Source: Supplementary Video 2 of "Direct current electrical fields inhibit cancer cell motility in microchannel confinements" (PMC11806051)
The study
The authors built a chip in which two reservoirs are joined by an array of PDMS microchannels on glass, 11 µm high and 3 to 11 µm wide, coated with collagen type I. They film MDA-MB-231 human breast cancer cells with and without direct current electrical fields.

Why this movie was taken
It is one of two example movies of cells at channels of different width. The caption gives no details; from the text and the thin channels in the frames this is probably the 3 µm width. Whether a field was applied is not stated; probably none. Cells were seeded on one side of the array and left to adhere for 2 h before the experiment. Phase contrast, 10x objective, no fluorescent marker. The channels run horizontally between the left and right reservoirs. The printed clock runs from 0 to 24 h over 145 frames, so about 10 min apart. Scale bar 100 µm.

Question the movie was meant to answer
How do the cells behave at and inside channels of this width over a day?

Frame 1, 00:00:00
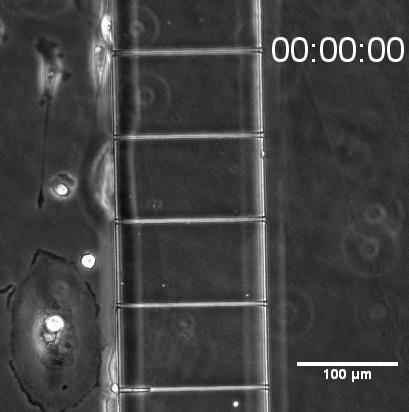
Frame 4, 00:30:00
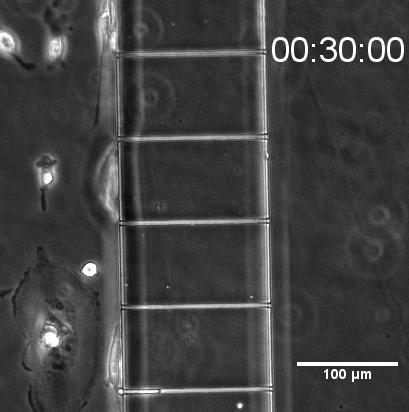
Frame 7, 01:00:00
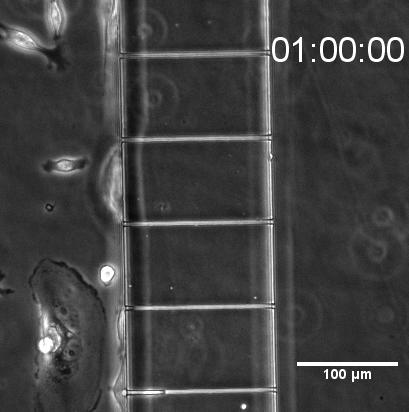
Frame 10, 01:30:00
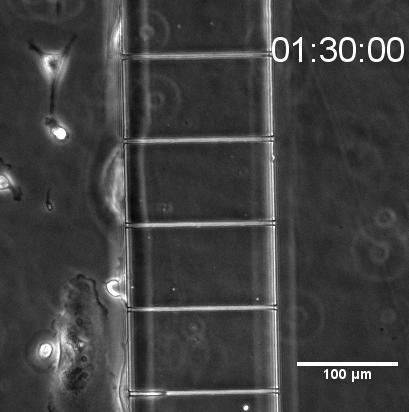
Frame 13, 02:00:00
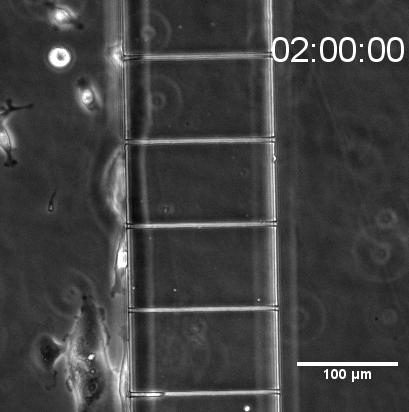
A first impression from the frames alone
Successive cells, tails and shed remnants lie on the same invisible line for 24 h and form an end-to-end single file. Frames: at time zero the long tail of the first polarised cell already lies close to this line. Its shed fragment, the spindle with the long straight tail (05:20 to 05:40), a remnant dot (06:10 to about 13:00) and, from about 12:20 to the end, up to three spindles in single file fall on or within several µm of it. From about 13:00 these cells move or stretch along it and rarely leave it, while a cell at the left edge of the view stays oriented across it and a lower cell lies obliquely. Known: cells follow adhesive lines, grooves, fibres and matrix or membrane trails left by other cells, and many cell types align perpendicular to a DC field. Inference: the cue is local, because the off-line cells do not share the alignment, so a global field or flow is less likely. A scratch, collagen strand or ridge beneath is simplest, since alignment is present at the start. A cell-laid trail that recruits later cells is the more novel option. The line may also keep cells from reaching the channels.

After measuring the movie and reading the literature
Cancer cells line up along one hidden track
In one film, four breast cancer cells, two of which split off from a third, stretched end to end along one straight, invisible line on the chip floor in the second half of a day, although most earlier cells that met the line were not held by it; a fine scratch or stuck strand of collagen is the likeliest but untested cause.

What could not be tested comes first. Nothing in the data images the line itself, no marker shows collagen or deposits, and the field status is unknown. The one available test, an optical trace in empty floor, was negative. The cause is therefore inferred.

What is seen is one line fixed to the chip. After registration, tails, lamellae and spindles fall on a streak straight to about half a micrometre over the view, 2 degrees off the wall and 73 to 81 µm from it. The single-file queue is real, but belongs to the second half of the day. Counted by eye on line-centred strips, 1 of 8 cells that met the line before 11 h stayed stretched on it for five frames or more, and 5 of 8 left sideways or withdrew. After 11 h, 4 of 4 stayed stretched along it and none left sideways. Two of those four came out of a third, so the independent comparison is 1 of 8 against 2 of 2 (p about 0.07). The on-line share of lamella area rises from 0.12-0.35 to 0.92, carried by the same few cells.

One event shows capture plainly: a cell reaching the line at frame 68 splits its front into two opposite arms lying on it within 10 to 20 minutes.

The simplest cause is a hairline scratch or adsorbed collagen strand. The lower cell's axis, extended 200 µm upwards, meets the earlier upper spindle's line to about half a micrometre. Against this, two other short fits miss by 8 to 9 µm, a cell had already lain along the lower stretch at frame 27, and a fixed cue does not explain the weak early hold. A cell 27 µm off the line lay wall-parallel for hours, so a weak wall or field effect may add to it; it would not fix one lateral position.

The companion movie has no stable line, but shows little floor. Text read, Figs 1-5 and supplementary legends of the source paper do not mention it; the supplementary images could not be displayed.

MDA-MB-231 cells are known to align rapidly on collagen-coated topography (PMC5394287), and breast cancer cells can follow cell-laid trails (PMC9091308). This is best read as an accidental case of known contact guidance in one field. What remains open is whether visiting cells strengthened the cue. Diversion from the channels was not measured.

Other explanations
(1) Cell-laid trail as the main cause: about 12%. For: remnants sit on the line; holding is later and stronger; I earlier thought no cell had lain along the lower stretch, but one did at f27 (y=348, +2 px, 2.5 deg), so a deposit there is possible. Against: collinearity to about 0.5 px between cells 200 µm apart; early remnants did not hold the cells that met them.

(2) Pre-existing cue strengthened by conditioning: about 25%, included within the 75%. For: 1/8 against 4/4 held. Against: really 2 independent late arrivals (p=0.07), and time is confounded with cell identity and crowding.

(3) Field, flow or wall alignment: about 8%. For: the wall-parallel cell 27 µm off the line before 11 h; perpendicular alignment in the paper at 500 mV/mm; field status unknown. Against: it does not set one lateral position; late off-line objects (3 object-frames, probably one cell) are at 24-85 deg, and the left-edge cell lies across.

(4) Chance placement: about 4%. Few cells, line chosen after seeing them.

(5) Camera or registration artefact: <1%; the line moves with the chip.

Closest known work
Nearest, opened: PMC5394287. MDA-MB-231 on collagen-coated ridges and grooves switch rapidly from random to directed migration on meeting the pattern. Same cell line, protein and behaviour. Left as new: only that one accidental line, not a patterned array, seems enough, and that holding increased over the day (few cells).

PMC9091308 (opened): MCF10CA breast cancer cells leave hyaluronan- and vesicle-rich trails that followers use; nearest to the trail reading, which has no marker here.

PMC8257581 (opened): cells leave long-lived footprints on 1D and 2D patterns that attract them back; nearest to conditioning; MDCK in the 1D passages read.

PMC8956187 (opened): self-reinforcing fibre alignment by single HT-1080 cells, but later cells did not follow earlier ones.

PMC5997297 (opened): MDA-MB-231 guided by microchannels and aligned collagen. PMC7642591 (opened): review of contact guidance.

Not opened: PMC3773336, PMC5161303 (collisions on 1D lines).

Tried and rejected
Optical trace of the line: negative. First orientation segmentation mixed in wall cells, redone. Withdrawn from my first version: "no earlier cell was stretched along the lower line" (a cell was, at f27); "upper cells predict the lower cell" as a general claim (one of three fits does); chance <1% (raised, because epochs share cells and a remnant). Moulded edge disfavoured by the 2.2 deg mismatch. Speed of the upward-moving cell about 1.1 µm/min over 90 min, not unusual beside the paper's Col I median of 0.83. Contact counts were made by eye by one reader, with no blinded recount.

